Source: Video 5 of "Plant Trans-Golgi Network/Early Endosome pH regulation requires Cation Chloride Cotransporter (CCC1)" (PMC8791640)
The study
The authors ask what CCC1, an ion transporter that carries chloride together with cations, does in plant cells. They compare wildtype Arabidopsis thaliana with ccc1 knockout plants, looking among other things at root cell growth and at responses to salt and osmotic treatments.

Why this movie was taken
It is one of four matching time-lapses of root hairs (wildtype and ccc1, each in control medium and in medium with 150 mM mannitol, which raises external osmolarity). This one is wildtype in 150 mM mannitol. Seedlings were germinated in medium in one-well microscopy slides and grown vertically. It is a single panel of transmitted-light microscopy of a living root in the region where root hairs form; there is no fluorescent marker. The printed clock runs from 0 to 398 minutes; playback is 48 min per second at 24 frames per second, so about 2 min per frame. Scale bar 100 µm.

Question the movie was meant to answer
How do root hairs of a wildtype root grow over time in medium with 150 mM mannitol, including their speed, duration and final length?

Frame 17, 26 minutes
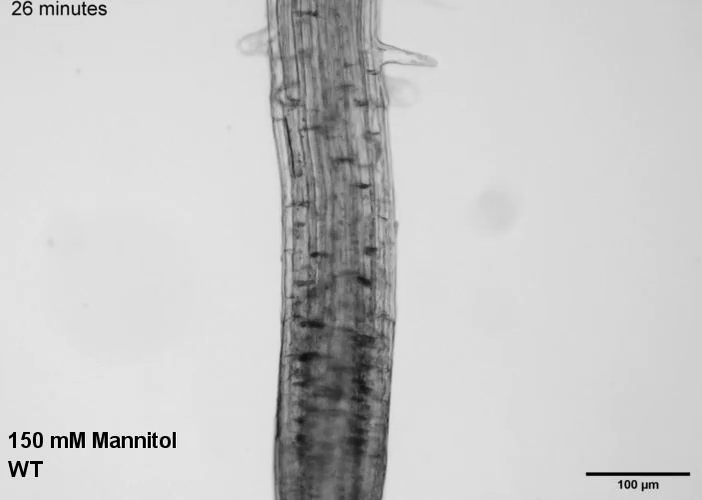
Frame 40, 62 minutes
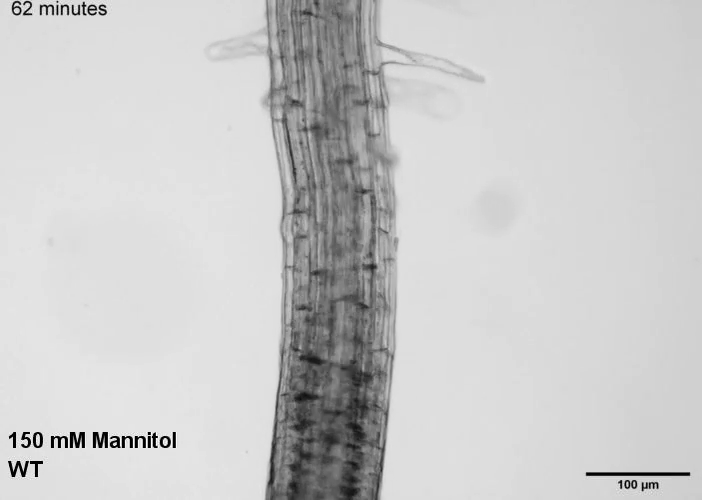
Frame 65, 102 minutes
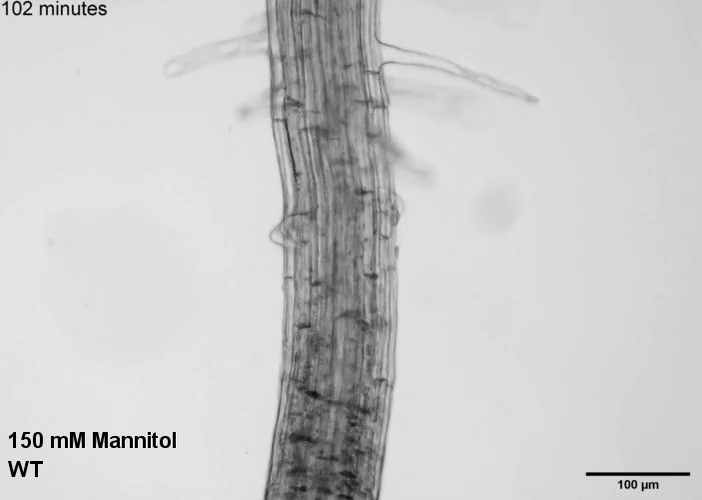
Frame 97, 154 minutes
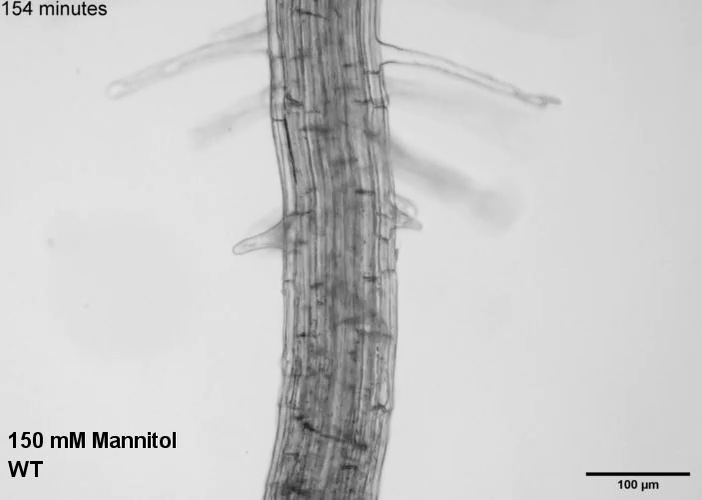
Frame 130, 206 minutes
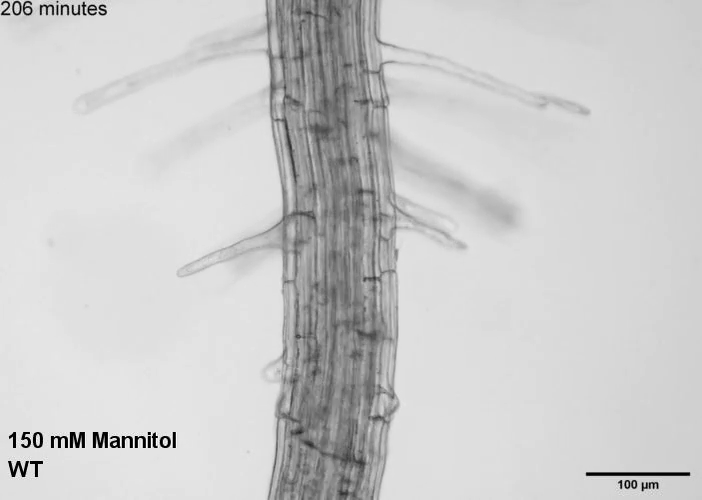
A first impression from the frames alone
Abrupt stop of a fast hair, then restart from one side of its blunted apex, leaving a permanent shoulder. Seen: the hair grows at about 1.4 µm/min, stops near 168 µm at about 110 minutes and holds until about 136 minutes. Its apex is blunt, and a narrower tip then emerges off-centre. The shoulder is still there at 398 minutes. Known: tip growth depends on a single focused apical domain of Rho GTPase, calcium and secretion. Inference: the domain dispersed over the dome and re-formed to one side, so the cell rebuilt polarity without new positional cues from the root. Alternatives are local resistance from the medium or turgor dropping below the apical wall's yield threshold and then recovering. The background does not predict a 20–30 minute reversible arrest in an acclimated wildtype hair.

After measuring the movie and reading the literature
Root hairs stall, then regrow from one side
In one wildtype Arabidopsis root growing in mannitol, two of five tracked root hairs nearly stopped for about 20 to 26 minutes, became blunt, and then restarted from one side of the tip, leaving a shoulder in the wall; the cause is untested.

What caused these stalls cannot be tested here. There is no marker for polarity, calcium or turgor, no z-stack, one root per condition, and the Methods passage does not say whether the slide medium was gelled. Tip width was judged by eye.

A root hair lengthens only at its tip, so its wall records what the tip did. The first reader saw one hair stop and restart, and that is real. The root does not drift and repeated frames are regular. The hair grew at 1.3-1.5 µm/min, fell below about 0.1 within about six minutes, crept from 163 to 165 µm between 111 and 137 min, and rebounded to about 0.9 before its final slowing. The apex stayed in focus and became blunt; a narrower tip left from its shootward side, and the opposite corner stayed as a shoulder to the end.

One more hair repeats this, which the reader had not listed: a near-stop at 135 µm from 228 to 248 min, a rounded end, exit on the shootward side and a shoulder that later fades. That makes 2 of 5 tracked hairs. Two others slow for several minutes but are too defocused to judge the tip, and a fifth slows without blunting. The events are not synchronous, and one neighbour kept its full speed throughout the first stall, which speaks strongly against a root-wide cause.

The other movies count against any wide claim. None of 16 hairs with usable tracks shows the full event, and that includes 6 ccc1 hairs in the same mannitol. Brief slow-downs do occur in control roots. Some automatic pause calls there were set aside as overlapping hairs from the kymographs alone. The excess in this movie could be mannitol, genotype, chance or this slide.

Two explanations remain close. Local resistance from the medium, followed by growth past it, is slightly preferred, though no obstacle is visible. Loss and off-centre re-formation of the apical growth domain fits nearly as well. The reader's inference that polarity was rebuilt fairly describes a moved growth site, but does not say why growth stopped.

The source paper's passages and figures that I opened, including Figure 4G-H for this experiment, give averaged curves and no pauses; bulged or branched hairs are shown only for ccc1. The nearest paper opened reports slower, shorter hairs in stiffer agar; others show hairs squeezing through gaps or buckling against a cantilever. What is left as new is a timed record of stall and side restart in two wildtype hairs without an applied shock. Many roots, in liquid and gel, with and without mannitol, would decide.

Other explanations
1) Spontaneous loss and off-centre re-formation of the apical growth domain, the first reader's inference: about 0.35. For: cell-by-cell timing, blunting, narrower new tip. Against or missing: no marker; an obstacle would give the same geometry, and a moved growth site does not say which came first. 2) Turgor dip or local wall stiffening in one cell, then recovery: about 0.17. For: both full events are in mannitol. Against: no shrinkage seen, apex looks wider rather than narrower, 0 of 6 usable ccc1 mannitol hairs show it; turgor and width were not measured, so it is not excluded. 3) Light damage: about 0.05; neighbours keep growing. 4) Leaving the focal plane or repeated frames: below 0.03; the target and L2 apices stay in focus, duplicates are regular singles.

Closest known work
Nearest opened: PMC11178823 (keyword passages): Arabidopsis hairs in stiffer agar grow slower and shorter with unchanged duration; same cell type and mechanical theme; no stall-and-side-restart in the passages read. PMC5431147 (passages): hairs deform their apex to pass microgaps and some stop in wide channels; no off-centre restart in the passages read. PMC12886323 (passages): hairs pushing a cantilever are slowed, indented and buckle. Abstract only: PMC7504304 and PMC9363702 (oscillating or pulsating growth), PMC3871054 (mutant wavy hairs and double tips). From memory, not tested: swelling and new outgrowth after Nod factor or osmotic shock. Left as new: timed single-cell record of a 20-26 min near-stop and side restart in 2 wildtype hairs without an applied shock.

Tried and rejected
Drift, focus exit and duplicated frames. Root-wide event. Against my reading or limiting it: 0 of 16 usable hairs in other movies show the full event; control and ccc1 hairs show brief slow-downs, so slowing is not special to mannitol; L1 slows without blunting; L2's shoulder fades; the target creeps during the stall. Automatic pause calls set aside from kymograph appearance only, not re-checked in frames: V3 A (47-59 min, 141-151), V3 C (115-123) and V6 B (101-115), read as overlapping or defocused objects; and V5 Rmid after 240 min, V5 Rlow after 345, V3 B/F and V6 C late, read as tracker loss. V6 F failed. V5 L1 313 min and L2 329-333 min are tracking noise or final slowing. A small notch on V6 hair A in its last frame was not followed up; its growth track is smooth. Tests the claim needs and that were not or cannot be run: apex width measurement, objective obstacle detection, z-stack, polarity/calcium/turgor readout, replicate roots, liquid versus gel.

